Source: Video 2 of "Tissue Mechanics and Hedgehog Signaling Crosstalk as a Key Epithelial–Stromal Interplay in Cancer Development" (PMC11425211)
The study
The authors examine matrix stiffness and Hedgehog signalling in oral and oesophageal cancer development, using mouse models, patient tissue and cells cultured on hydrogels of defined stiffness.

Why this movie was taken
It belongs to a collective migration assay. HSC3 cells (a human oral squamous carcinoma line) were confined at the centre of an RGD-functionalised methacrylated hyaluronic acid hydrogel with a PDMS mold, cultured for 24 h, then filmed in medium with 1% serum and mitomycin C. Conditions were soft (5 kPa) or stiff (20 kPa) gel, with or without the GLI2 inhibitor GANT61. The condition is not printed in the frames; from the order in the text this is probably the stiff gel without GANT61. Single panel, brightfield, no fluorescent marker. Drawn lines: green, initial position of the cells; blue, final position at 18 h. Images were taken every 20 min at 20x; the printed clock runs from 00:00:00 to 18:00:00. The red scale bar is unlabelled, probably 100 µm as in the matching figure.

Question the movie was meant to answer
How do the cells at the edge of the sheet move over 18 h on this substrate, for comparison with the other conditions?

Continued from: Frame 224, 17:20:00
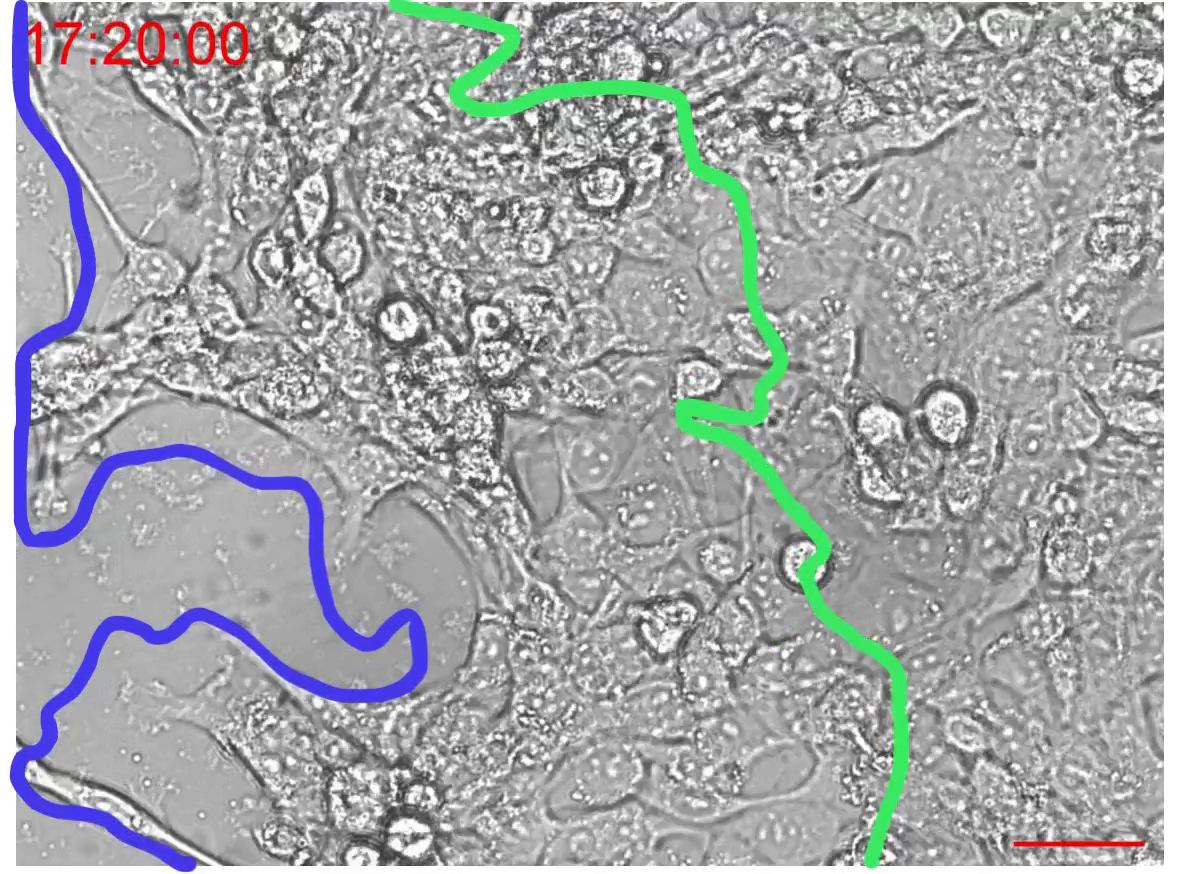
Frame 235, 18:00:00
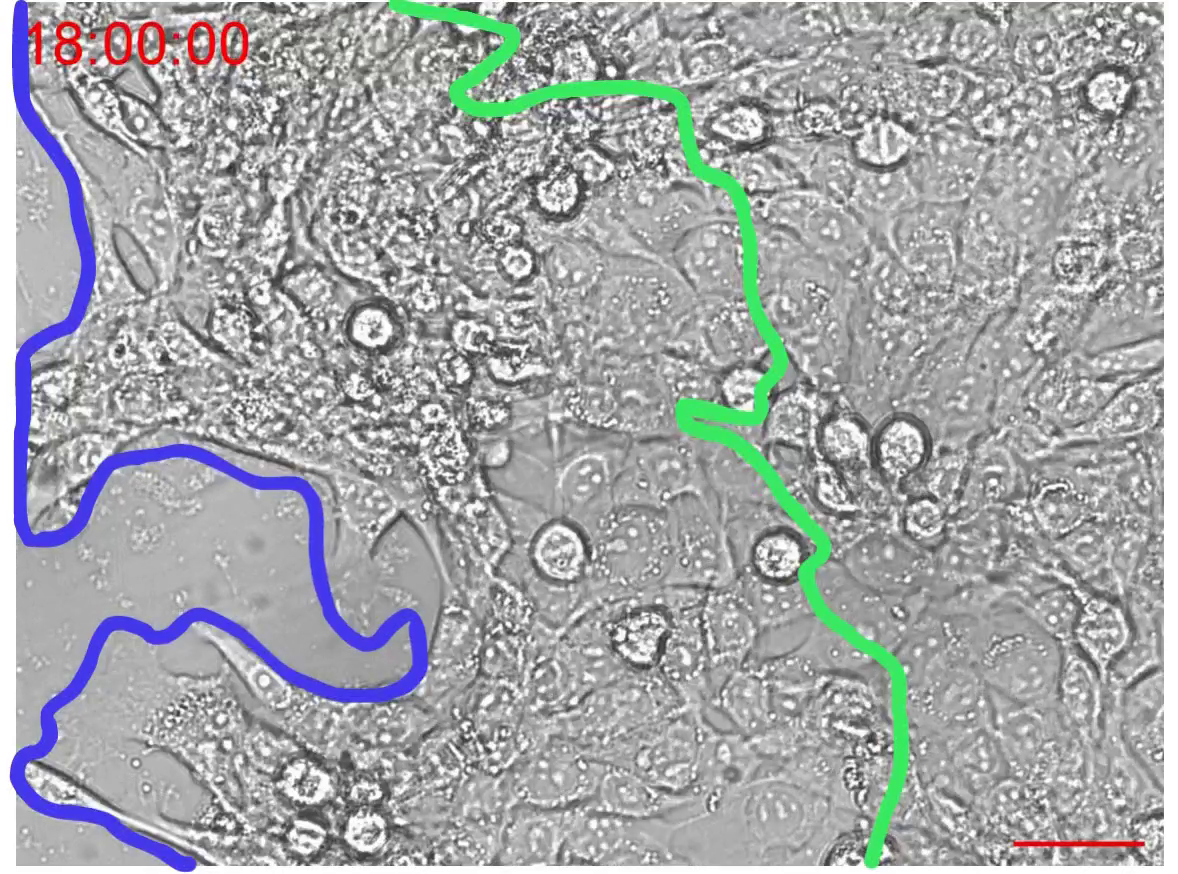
The HSC3 sheet ends the assay as a continuous, mostly closed front. Cells spread across the recess above the wedge, where a single fine tail stood at 17:20, leaving one lens-shaped gap beside a spindle cell. The concave margin gains about a quarter of a scale bar, and a spindle-shaped cell extends along the lower corner. Round cells near that corner and deeper in the sheet still drift outward by roughly a third of a scale bar, so followers are still carried forward.

A star-shaped cell behind the front rounds up after 17:40, leaving a taut strand. Mitosis or lost grip could explain it. A round cell behind the starting line now shows a midline band like a metaphase plate, as earlier cells did just before splitting, but a banded round cell near the lower corner at 17:20 has not split, so a band alone is not proof.

Between the drawn lines, the edge advanced about 3.5 scale bars at the concavity, at least 5.5 at the wedge, where it meets the field limit, and about 6.5 at the lower front, where the line follows a long single spindle with bare gel behind it. Migration and spreading probably dominate, but this movie alone cannot assign the advance to stiffness or GLI2.

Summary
HSC3 carcinoma cells invade bare gel as a linked sheet. Protrusion and integrin grip probably move the front, actomyosin draws bodies forward, and junctions share the load; no molecule was imaged. Little crosses the line in the first 40 minutes, then a wedge grows by 02:20 and stretches into a strand by 04:40. Its tip lets go and recoils between 05:20 and 06:20. Flat cells then broaden the front (08:40), and a broad-based leader re-forms by 11:00. That leader loses its tip by 12:20, but followers hold most of the ground. It regrips by 13:00 and the wedge reaches the field limit by about 15:40. Its pull opens gaps, most obviously at 14:00, which spreading cells fill. Heaped cells flatten over the same hours, probably supplying area, and the front takes in spindle cells and strays. Cells keep dividing, to at least 17:00. By 18:00 the sheet is mostly closed, with one deep concavity.

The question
Edge cells advance collectively but unevenly, by cycles of protrusion, grip, failure and rescue by followers. Frames 06:20 (recoil), 12:40 (regripping), 14:00 (strained gaps) and 18:00 (consolidation) show this. Net advance is at least 5.5 scale bars at the wedge, cut off by the field edge, and about 3 to 3.5 at the concavity, where the visible cell margin lies somewhat behind the drawn line. If the bar is 100 µm, that is roughly 30 and 17–19 µm/h. The lower front is less comparable: its line lies about 6.5 bars out, but it follows a single spindle, and cells from ahead of the sheet joined there.

The movie answers clearly how this edge moves, and the comparison only partly. The drawn lines lie on average 5.0 scale bars apart here, against about 1.5 and 2.6 in the paper's two sister movies, so this edge is the fastest of the three. With one field each and conditions not printed, that cannot by itself show an effect of stiffness or GLI2.

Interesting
1. Leaders fail, and the outcome seems to follow their support. The solo spindle recoiled about 2.5 scale bars (08:00–08:20), the narrow strand's tip over one by 05:40, and the broad wedge's leader about two thirds of one by 12:20. Junctions and followers may buffer adhesion failure; in MDCK sheets a leader's territory extends only as far as force is transmitted through the monolayer (PMC6110746). The recoils are clear, the cause moderately likely, with one case of each. Test with traction force microscopy, paxillin and E-cadherin reporters, and laser cutting of links.

2. Cells divide despite mitomycin C. Round cells become pairs that flatten, around 03:40, 13:20, 14:00, 16:20 and 17:00; two showed a plate-like band 20 minutes before splitting (13:40, 16:40). I am confident of division, less so of the reason: an incomplete block, or slow completion of replication, since mitomycin hinders replication without stopping it in other human cells (PMC4278321). Test with EdU labelling, a histone reporter and a dose series.

3. Persistently round cells drift outward with the sheet, nearly a scale bar from 14:40 to 16:20. They may be passengers carried on other cells, so counting them as migrating would mislead. The drift is clear; passive carriage is likely. Test with confocal sections, viability dye and mosaic membrane labels.

